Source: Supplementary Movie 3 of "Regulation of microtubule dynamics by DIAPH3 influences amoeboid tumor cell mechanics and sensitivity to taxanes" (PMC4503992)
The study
The authors reduce the formin DIAPH3, a cytoskeletal regulator, in cultured human tumour cells and test what this does to microtubules, to the forces cells exert and to the response to microtubule-targeting drugs.

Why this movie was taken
It is one of a set of live recordings comparing control cells (Movies 1 and 2) with DIAPH3-silenced cells (Movies 3 and 4). The cells here are DU145 human prostate cancer cells carrying DIAPH3 shRNA, with no drug mentioned. They were infected with CellLight emGFP-tubulin, so the single grey-scale channel shows tubulin, both in microtubules and unpolymerised; brightness differs between cells. Spinning disc confocal, 100x objective, one panel, no printed clock. There are 41 frames, 3 s apart, about 2 min in all. Scale bar 10 µm.

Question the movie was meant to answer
How do the microtubules of DIAPH3-silenced cells behave over seconds to minutes, and does their length change?

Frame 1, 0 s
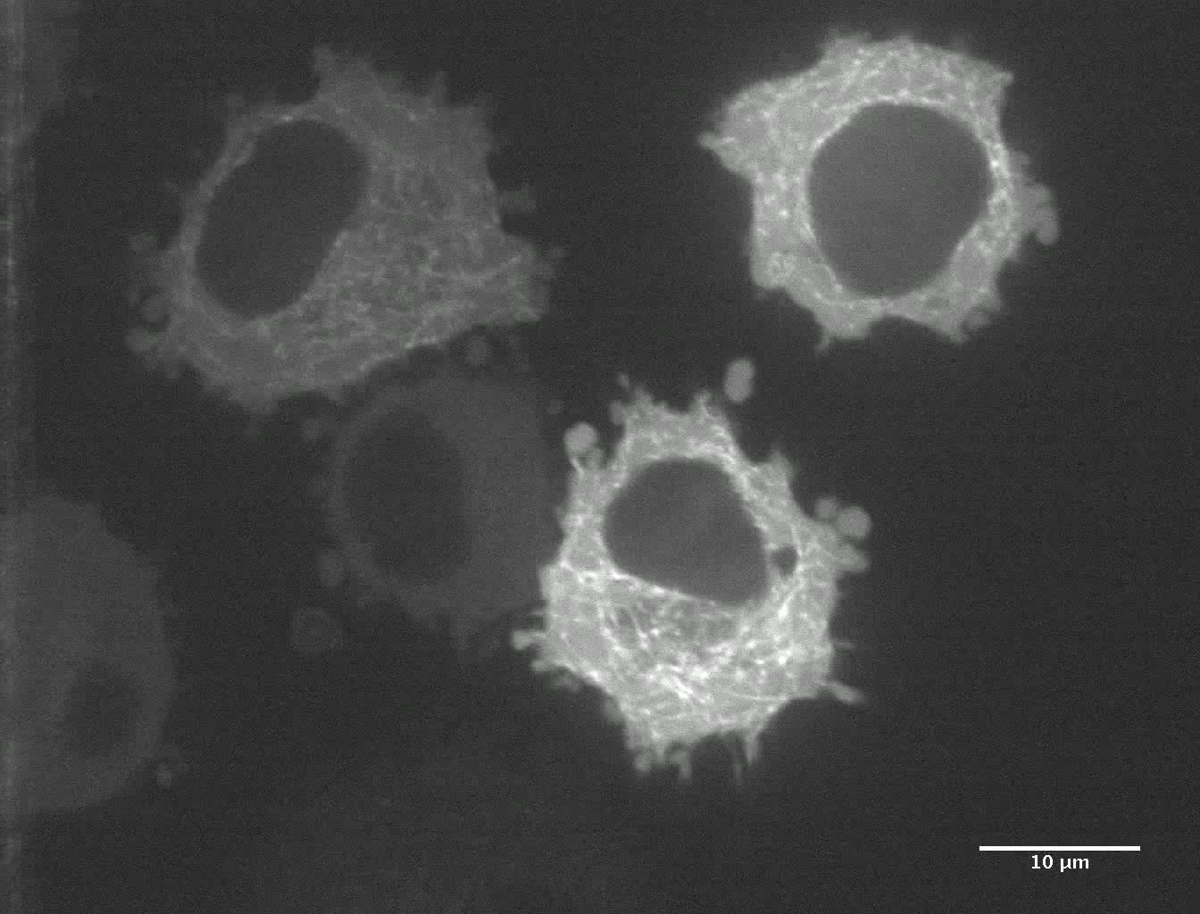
These DU145 prostate cancer cells are in interphase: each resolved cell keeps tubulin out of an intact nucleus and packs its microtubules into the surrounding cytoplasm. Microtubules are hollow polymers of αβ-tubulin that switch between slow growth and rapid shortening as GTP-tubulin caps are gained and lost, exchanging subunits with a soluble pool. DIAPH3 (also called Dia2) nucleates and elongates actin filaments and, as a separate activity, stabilises microtubules (PMC11570701), so silencing it could alter both filament lifetime and the actin cortex. The movie asks whether microtubules here change length over seconds to minutes.

At the start the network is well polymerised. In the brightest cell, curved and crossing filaments are densest in the broad cytoplasm on one side of the nucleus, probably around the centrosome, though no single focus is resolved. The strong haze between filaments is free tubulin plus out-of-focus polymer; the dimmest neighbours probably express little reporter or lie out of focus.

The cells are compact, with spiky margins and rounded blebs that hold diffuse tubulin but no resolvable filaments. Blebs form where membrane detaches from a contractile cortex. Loss of DIAPH3 has been linked to an amoeboid switch with destabilised microtubules in other work (PMC11570701), but control cells in this study also carry rounded marginal lobes, so their presence alone does not show an effect of silencing.

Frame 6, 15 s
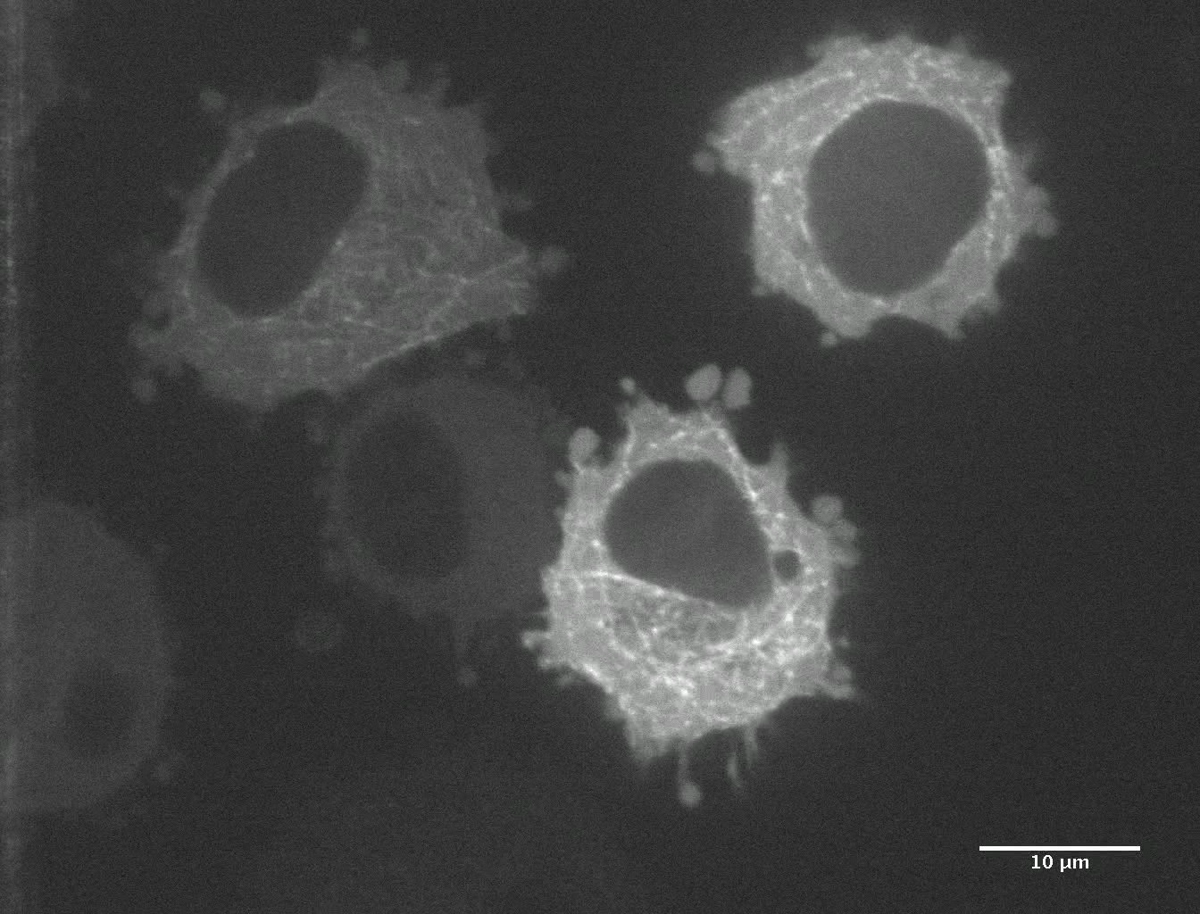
The cell surface changes faster than the microtubule array. In the brightest cell, a new bleb appears beside an existing one by 3 s, reaches about 2 µm across by 6 s, then holds its size. Fast inflation followed by a plateau fits pressure pushing cytoplasm under membrane that has come free of the cortex, with actin probably reassembling later. Its even tubulin signal suggests soluble dimers flowed in without resolvable microtubules. Blebs also appear on the two other well-labelled cells, and a stalk with a rounded tip emerges from the brightest cell's far margin by 12–15 s, although either could partly be moving into focus.

The microtubules shift and rearrange, but the filaments along the nuclear edge persist and the array does not collapse. Filaments in the dimmer well-labelled cell look longer and straighter; because the focal plane probably shifted slightly, this is not yet evidence of growth.

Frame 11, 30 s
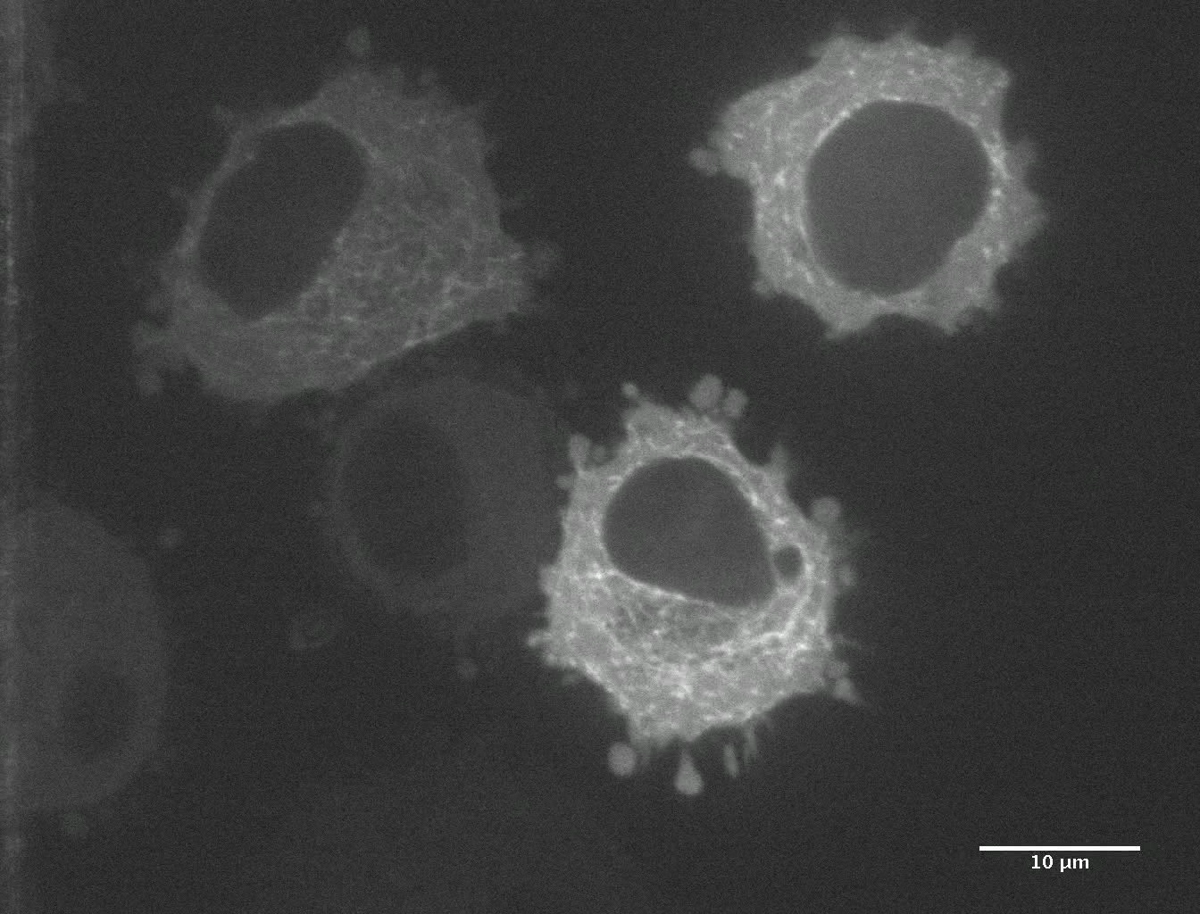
The brightest cell keeps blebbing, with membrane patches at different stages at once. On its margin away from the nucleus, a new bleb is already round at 21 s and stays near 2 µm across, repeating the fast inflation and plateau seen earlier. The stalked bleb beside it becomes a broader teardrop, as if more cytoplasm is entering. At the opposite end, the older bleb of the pair narrows from about 1.9 to 1.4 µm between 15 and 30 s and moves toward the cell by nearly 1 µm, while its newer neighbour stays close to 2 µm until 27 s. Separate behaviour side by side fits retraction of the older bleb, which in other blebbing cells is driven by a rebuilt actomyosin cortex. The lobes near the vacuole-like compartment instead blur where they are, so those may simply leave the focal plane.

The microtubules remain polymerised. In the brightest cell, curved filaments between the nucleus and the side margin become clearer, while those along the nuclear edge persist. In the dimmer well-labelled cell, a straight filament or bundle running to the cell's corner stays visible but becomes kinked by about 27–30 s. Bending or sliding as the corner draws in could do this, as could a slightly different optical section, so no net length change can be claimed.

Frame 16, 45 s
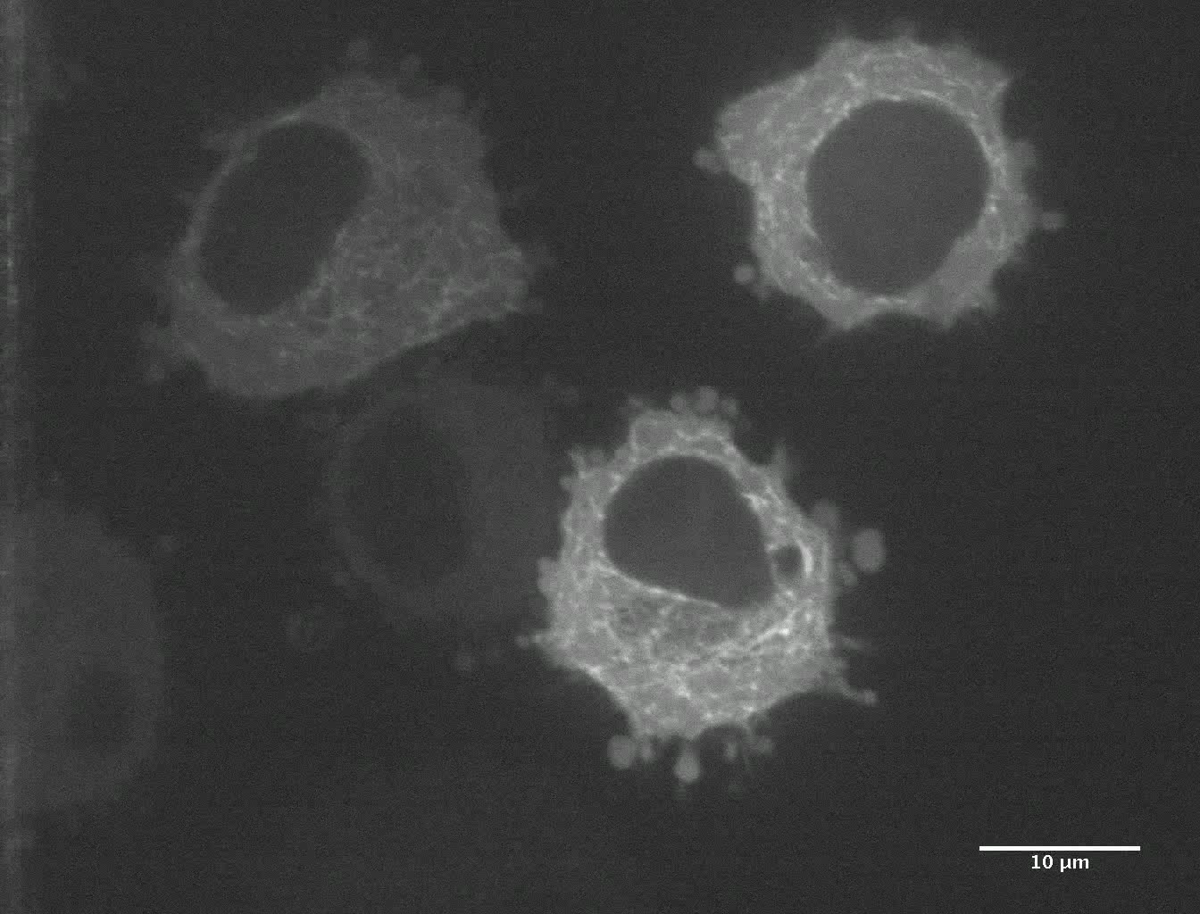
The brightest cell is still blebbing, and protrusions at different stages share its surface. Beside the vacuole-like compartment, an oval bleb about 2 by 2.5 µm is absent at 36 s, essentially full-sized at 39 s, and then unchanged. No connection to the cell body is resolved; a thin or out-of-plane neck is likelier than a shed fragment, and the bleb could partly have entered focus. The teardrop bleb on the opposite side of the cytoplasm from the nucleus rounds up and sits closer to the cell, while the older pair at the nuclear end shrinks further, strengthening the case for retraction. On the side margin below the vacuole-like compartment, a pointed projection lengthens into a stalk with a rounded tip. The other bright cell gains small blebs at 42 and 45 s.

These blebs still show no resolvable filaments, so soluble tubulin probably fills them. The brightest cell's curved bundles and nuclear-edge filaments persist, with a segment beside the vacuole-like compartment becoming clearer. Filament ends cannot be followed, so neither growth nor shortening is established.

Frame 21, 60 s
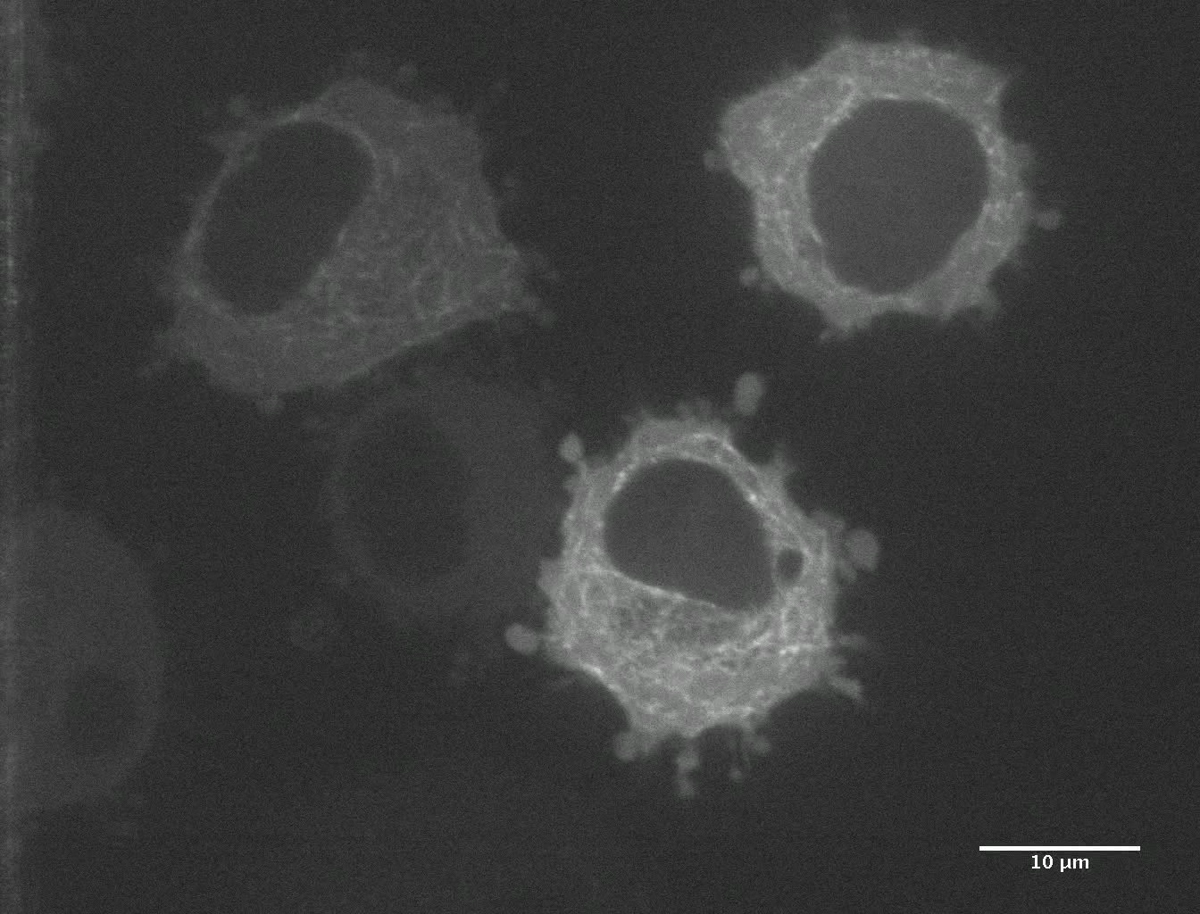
The brightest cell starts three new blebs at different places within about 12 s, so cortex failure is local rather than a single coordinated contraction. On its side margin, a small tip at 45 s becomes a bleb close to 2 µm across by 48 s, then plateaus. At the nuclear end, an oval bleb about 2.5 µm long is obvious by 54 s, where only a small one sat at 51 s, while a third inflates nearby from 54 to 60 s. Meanwhile the teardrop bleb and its neighbours shrink into irregular remnants, the stalked projection shortens and thickens, and the oval bleb beside the vacuole-like compartment starts to dim from about 51 s and to shrink by 57 s. Growth beside shrinkage on one cell argues against focus as the only cause and fits local retraction, probably by rebuilt actomyosin.

Beneath the blebs, the cell body is slowly drawing in: the brightest cell's outline has become rounder and its area in the plane is about 8% smaller than at the start, while its nucleus keeps its size. Rising contractility or weakening adhesion could do this.

The nuclear-edge filaments persist. The segment beside the vacuole-like compartment fades and the curved bundles lose definition, while a filament arching over the nuclear end sharpens. Depolymerisation, sliding or a change of optical section could explain this, so length change remains unproven.

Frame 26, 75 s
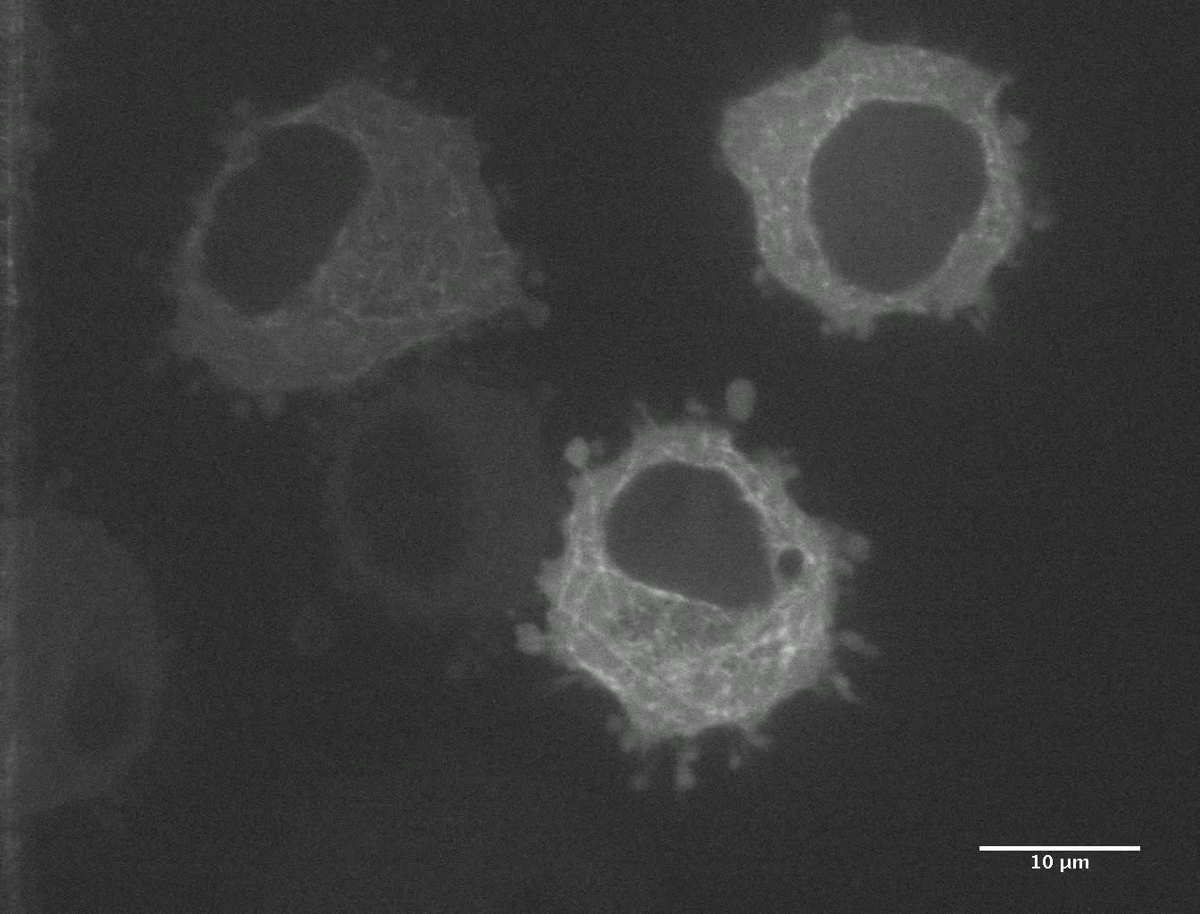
The brightest cell has moved from mostly starting blebs to holding and withdrawing them. The bleb beside the vacuole-like compartment, full-sized from 39 to about 50 s, keeps shrinking, dimming and moving inward until only a faint remnant is left at 75 s. Inflation within one frame followed by withdrawal over about 20–25 s fits quick pressure-driven filling, then gradual pulling-in by a rebuilt actomyosin cortex, though focus may add to the dimming. The oval bleb at the nuclear end and the side-margin bleb keep roughly their size, so each bleb runs on its own clock. The other bright cell raises a new bleb on its flank by about 72 s, still holds the one from 42 s, and has withdrawn the bleb at its opposite corner.

Long, straight filaments become clear in the brightest cell's broad cytoplasm and near the lower edge of the dimmer cell's. They span several micrometres and emerge within about 10 s. Microtubules in spread 3T3 cells grow at about 0.3 µm/s, with a minority nearer 0.8 µm/s (PMC6698575), so growth alone could cover part of that distance. However, the brightest cell's filament strengthens along much of its length rather than behind an advancing tip, which favours refocusing, sliding or bundling. Beside the other bright cell's nucleus, a short filament that began to show at about 57 s also strengthens, without a traceable end. The filaments bordering the nucleus persist, but the arching filament loses definition.

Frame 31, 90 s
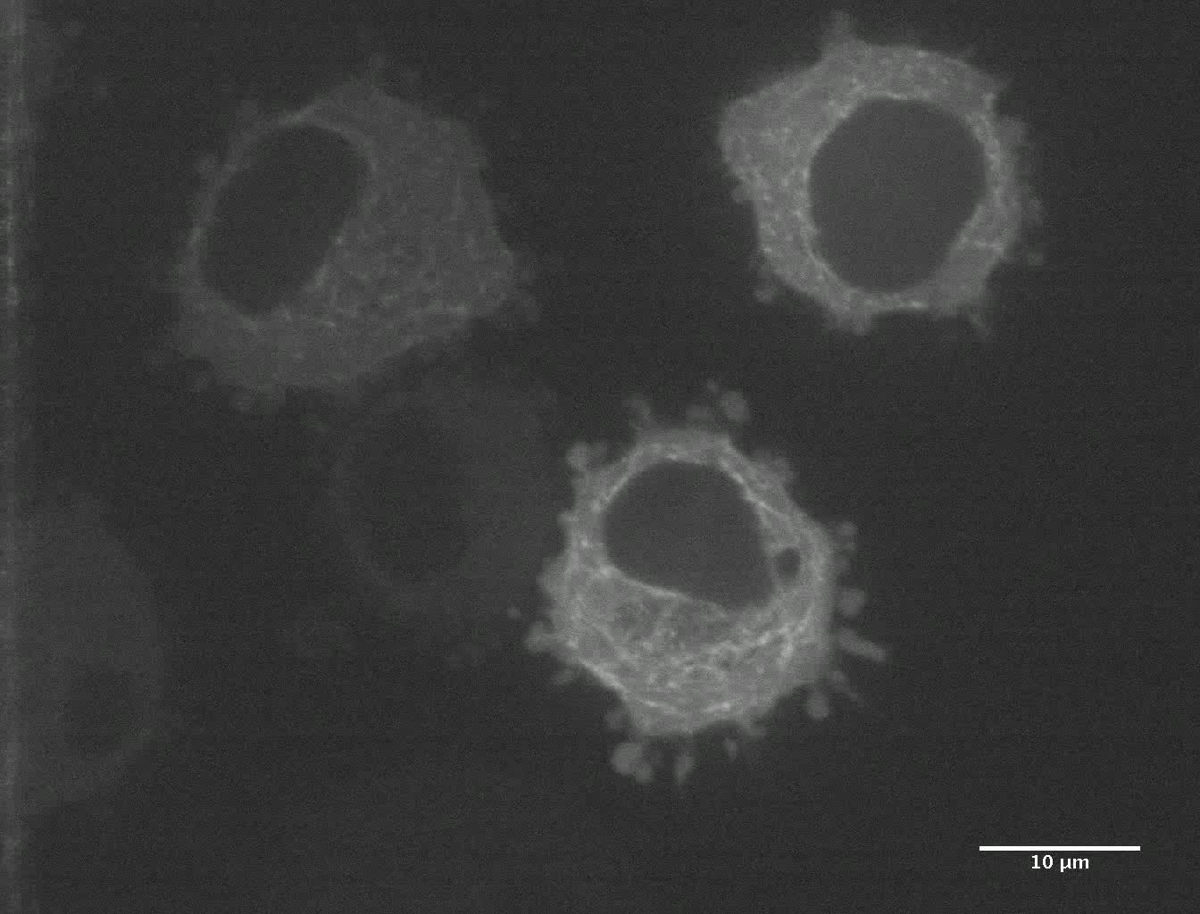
The brightest cell swings back to starting blebs, so the quiet phase at 75 s was brief. On its side margin below the vacuole-like compartment, a bleb is half-formed at 78 s, round by 81 s, and then holds near 1.5 µm. A second rises further round from 81–84 s, beside the earlier pointed projections, and at the pole away from the nucleus a third reaches about 2 µm between 84 and 87 s. At the same time older blebs withdraw. The one on the opposite side margin, steady since 48 s, is pulled in from about 78 s and is clearly smaller by 90 s; the oval bleb at the nuclear end also shrinks after about 80 s, and the one beside the compartment is a small remnant. Their plateaus of roughly 25–30 s before withdrawal are consistent with time needed to rebuild a cortex, so failure and repair probably run side by side. No resolvable microtubules enter the new blebs.

The array stays polymerised: the brightest cell's nuclear-edge filaments persist, and curved bundles sharpen in its broad cytoplasm. The dimmer cell's lower filament is still clear at 81 s and then weakens, partly because the image at 90 s is softened by compression. Beside the other bright cell's nucleus, the filament seen since about 57 s is now strongest and spans the cytoplasm from nucleus to margin at 84–90 s. It could have grown or come into focus; with no end to follow, length change remains unproven.

